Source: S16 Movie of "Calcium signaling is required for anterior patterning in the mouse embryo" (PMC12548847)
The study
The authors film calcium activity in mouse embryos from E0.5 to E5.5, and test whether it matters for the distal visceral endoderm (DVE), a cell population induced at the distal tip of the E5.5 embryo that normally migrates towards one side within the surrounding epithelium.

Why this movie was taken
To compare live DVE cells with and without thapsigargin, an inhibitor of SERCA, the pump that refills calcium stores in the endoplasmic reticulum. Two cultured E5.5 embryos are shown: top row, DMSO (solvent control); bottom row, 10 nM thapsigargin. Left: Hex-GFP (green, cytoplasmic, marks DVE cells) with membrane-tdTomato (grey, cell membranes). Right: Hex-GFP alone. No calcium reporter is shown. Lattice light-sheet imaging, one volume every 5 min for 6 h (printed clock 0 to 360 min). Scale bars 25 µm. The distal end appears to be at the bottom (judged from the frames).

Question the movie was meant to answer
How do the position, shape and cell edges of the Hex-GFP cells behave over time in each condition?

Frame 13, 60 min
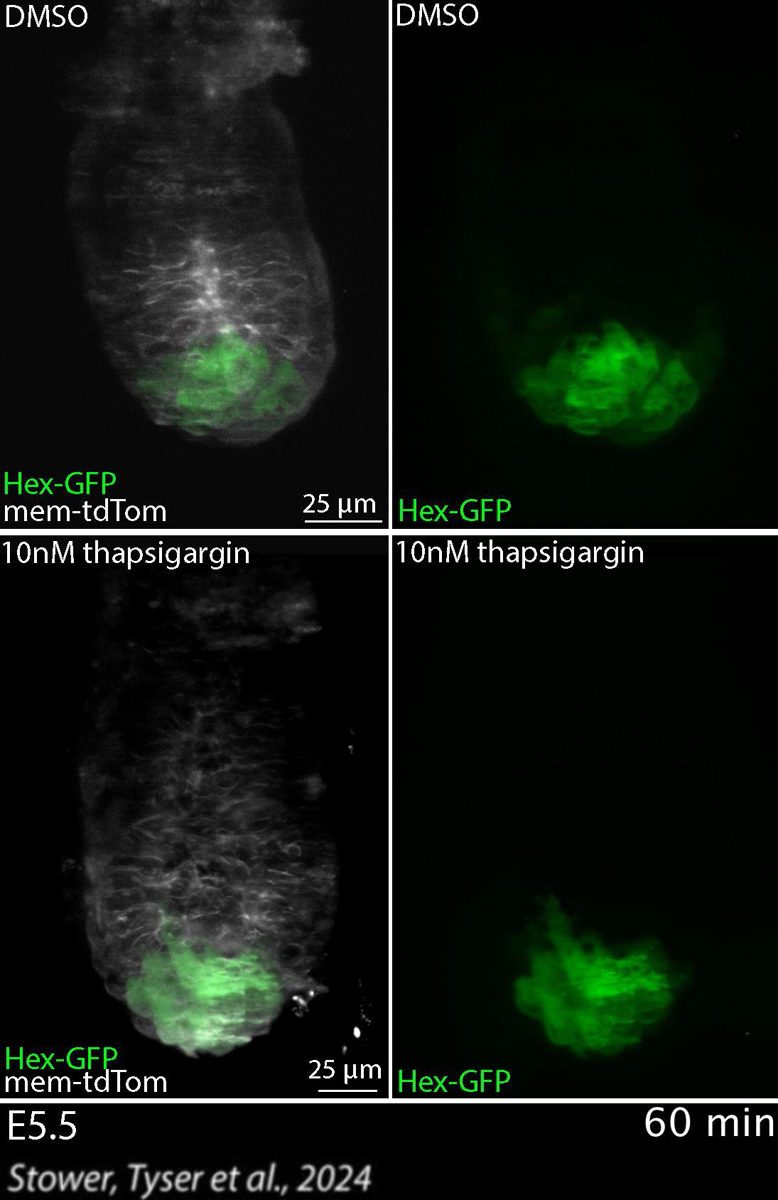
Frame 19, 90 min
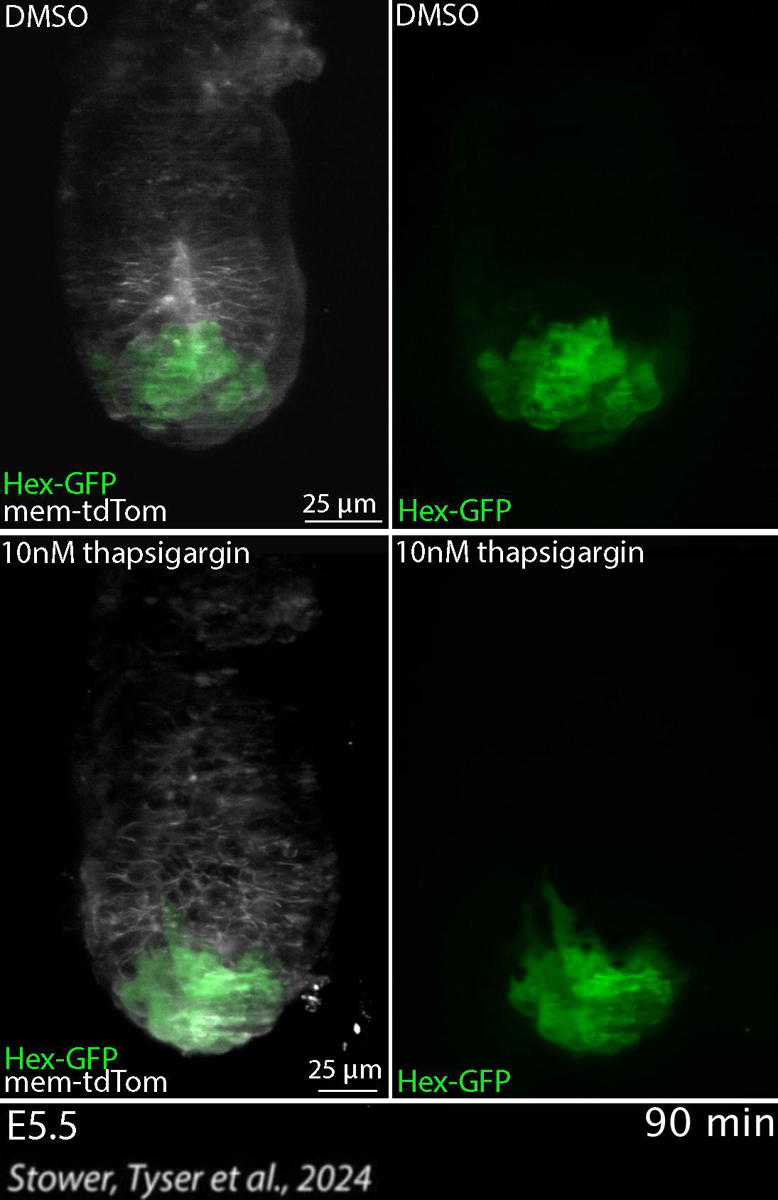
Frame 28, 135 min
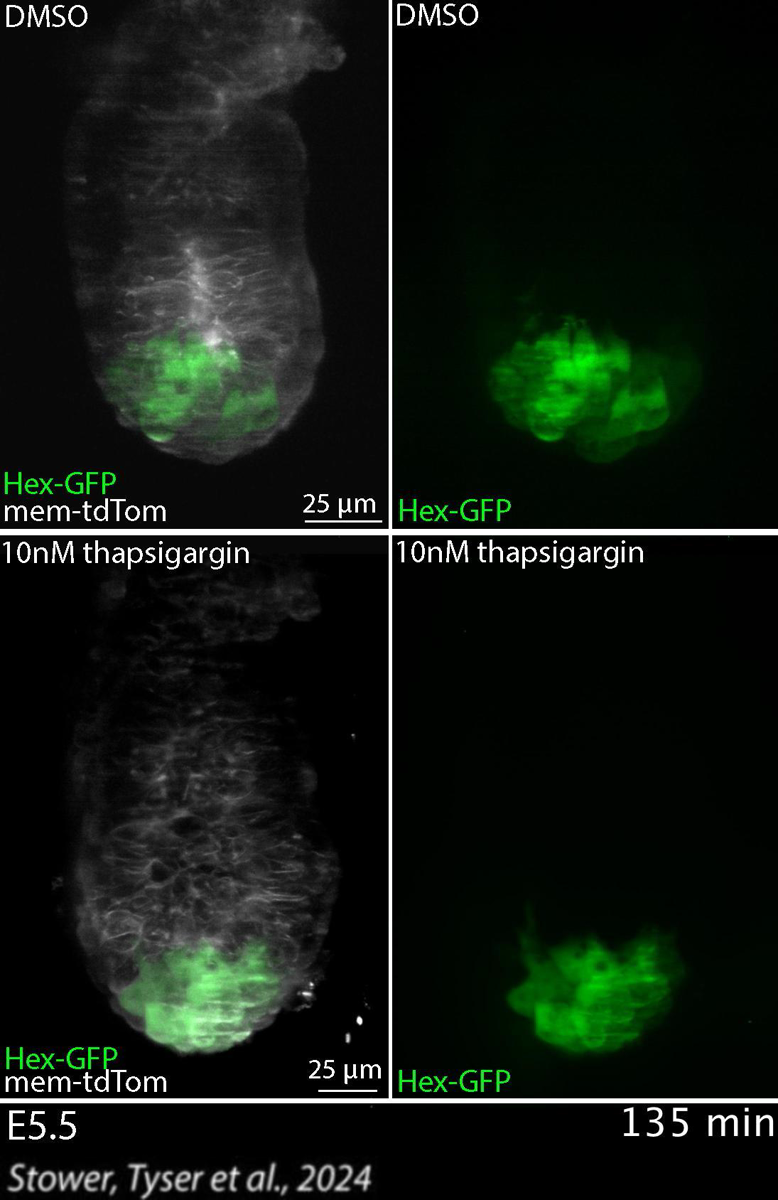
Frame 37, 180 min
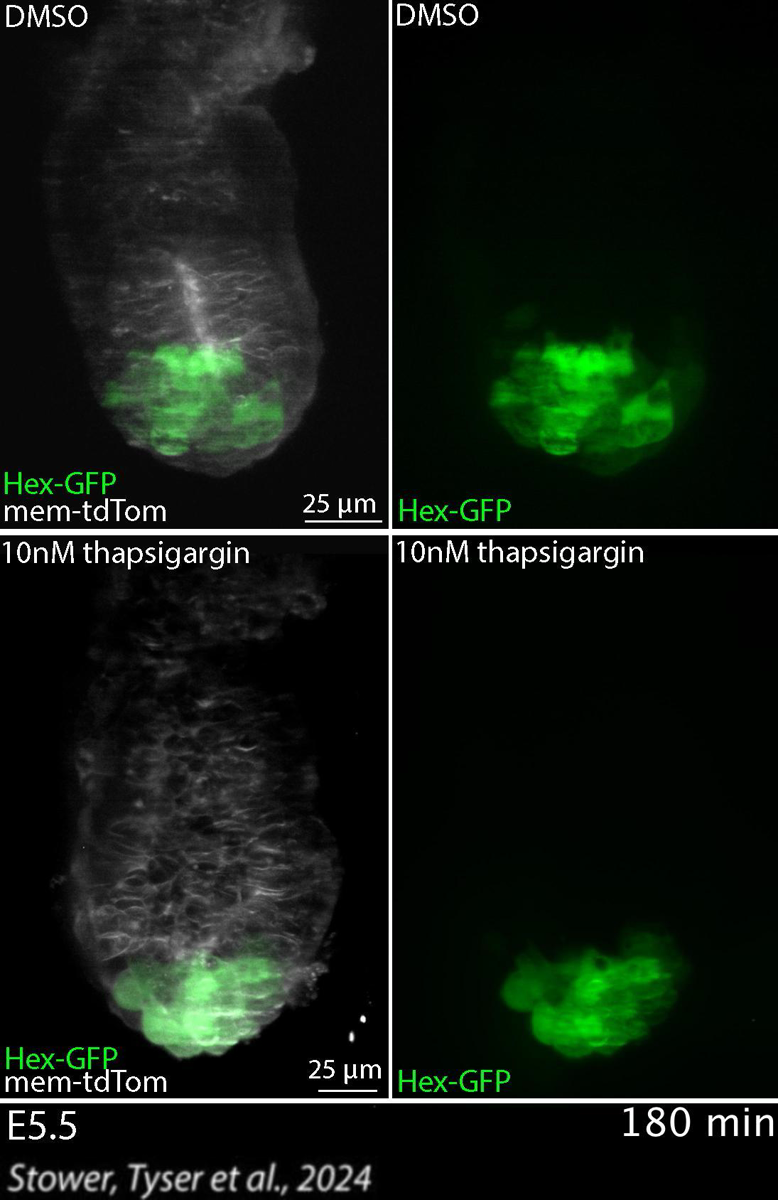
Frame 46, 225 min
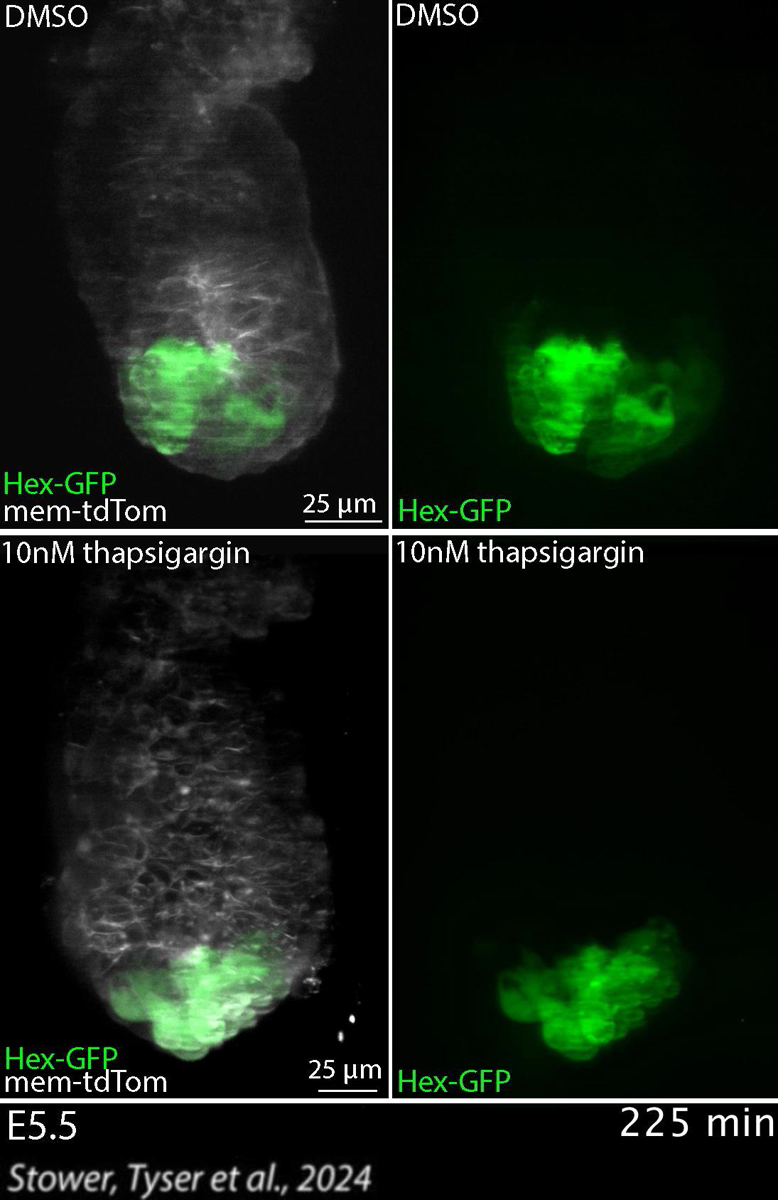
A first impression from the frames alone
The shoulder that protruded became the lagging lobe, and the opposite shoulder rose. Seen: the long processes arise from one shoulder (about 30-90 min; the slender one is gone by 180 min). A cell on that side then becomes a rounded, notched lobe. Between about 185 and 225 min the opposite shoulder rises, with the distal edge beneath it, although it had made no long process. Established: DVE cells normally send protrusions in their direction of travel. Inference: the group may have probed one direction, failed to gain traction, and then been biased the other way. That would mean a late or slowed choice of side rather than a simple block of migration. Against this, the embryo outline flattens on the rising side at the same time, so passive tilt or tissue deformation is a serious alternative.

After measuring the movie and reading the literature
Treated cells reached left but shifted right
In one drug-treated mouse embryo, the marked cells sent long processes up the left side for about two hours, yet the right edge of the group is the one that gained ground, by roughly one cell width; whether the cells crawled there or the embryo changed shape or turned cannot be told from this flat view.

What cannot be tested comes first: this is a flattened view of one treated embryo, so active crawling, turning of the embryo and tip reshaping cannot be fully separated, and recurrence and drug dependence are untested.

DVE cells normally extend long basal projections in the direction they travel (PMC2914637). The first reader saw processes on the left, then a rise on the right, and suggested failed probing followed by the opposite choice.

The mismatch of sides is seen. Processes longer than 8 µm occur in 8 of 73 frames on the left and 0 of 73 on the right. With processes removed, the group goes from 2 µm left-high to 16 µm right-high at 280 min, then back to 12 µm at 360 min, whether the threshold is fixed or scaled to brightness.

Tilt of the whole embryo is only part of it. Unlabelled tissue turns 3.3° by 240 min, the group 7.2-9.4°. Against the tissue just above each shoulder, the right rim gains 11-12 µm by 240 min and 18-19 at 280, keeping 12.5-15.5 at 360 min; the left gains about 7 µm at 40 min and loses it. This went against my earlier preference for passive deformation. On the other side, the lower right outline rises together with the cells, the gain partly reverses, and a bright cell coming into view contributes to the 280 min peak.

The sequence in the title is not upheld. The right rim was already gaining by 100-140 min, while left processes were out, so the two sides overlap rather than switch. The lobe is a bulge from frame 1, with the slender process rising beside it. The right also had short and blunt edges of its own.

The DMSO embryo gives no clean control; read naively, it too has more process signal on the side that does not rise, which counts against a drug effect.

The paper reports the main biology: projections in 26 of 26 treated embryos, migration in 2 of 26. Fig 6H' shows these left processes as 'anteriorwards', with the last still at 135 min; the later shift is not mentioned. The authors already propose that projections are insufficient or altered, and misdirected AVE movement is known in Pten mutants.

Conclusion: a real left-right mismatch in one embryo; a limited shift to the right is the leading reading at about 45%, and steering reversal is not established. The decisive test is process side against displacement, in 3D tissue coordinates, across the authors' 26 treated and 17 control volumes.

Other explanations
1. Passive reshaping of the distal tip, with an arrested but protrusive group (about 35%). For: outline and cells move together; partial fall-back after 280 min; the group stays far from the marked boundary in Fig 6H''. Against: the right rim gains ground over local tissue. My first draft preferred this rival; a check lowered it.
2. Viewing effect: turning about the long axis or in depth (about 20%). For: the tissue above the left shoulder drifts about 12-13 µm leftward and that above the right about 0-5 µm, the membrane pattern changes, and a dim right lobe appears at 160-180 min. Against: the lower outline itself changes shape.
3. True reversal after failed probing on the left (a subset of the first reading, about 10%, not additional). Against: the two sides overlap in time; the lobe is present from frame 1.
4. Rigid tilt of the whole embryo alone: rejected as the full cause.
5. Frame repeats, threshold or brightness: rejected.

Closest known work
Nearest: PMC12548847 (source; opened): same embryo, projections kept, migration failing. Left as new: the side of the long processes and the side that gains ground differ in this embryo.

PMC2914637 (opened): wild-type AVE cells extend long projections in the direction of movement for about 3 h; Rac1 mutants lack them and stay distal. Same: process form and duration. Differs: here no lasting gain on the process side.

PMC11511681 (opened): Sema6d mutants have altered basal projections and migration speed; drift and growth were removed before analysis. No opposite-side shift in the passages read.

PMC4216468 (review; opened): in Pten mutants AVE cells move in random directions over shorter distances. Same: misdirected movement. Differs: dispersal, not a group shift.

PMC3274502 (opened): Nodal and Cripto mutants arrest distally; no projection-direction result in the passages read.

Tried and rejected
My first draft said mainly passive tilt and tip deformation. The rim-versus-local-tissue test went against it, so that reading was lowered and the verdict moved to 'cannot tell'. Lobe equals process cell: not upheld, not excluded in a projection. Process length from one threshold was unstable, so two were run. DMSO as control was not valid: process reach in its 'right half' was up to 11 µm while the left rose, which taken at face value would be the same mismatch in an untreated embryo and counts against a drug effect; but that half includes the cleft between bright groups, and the cluster turns and drifts strongly. Checks returned no results and were redone.

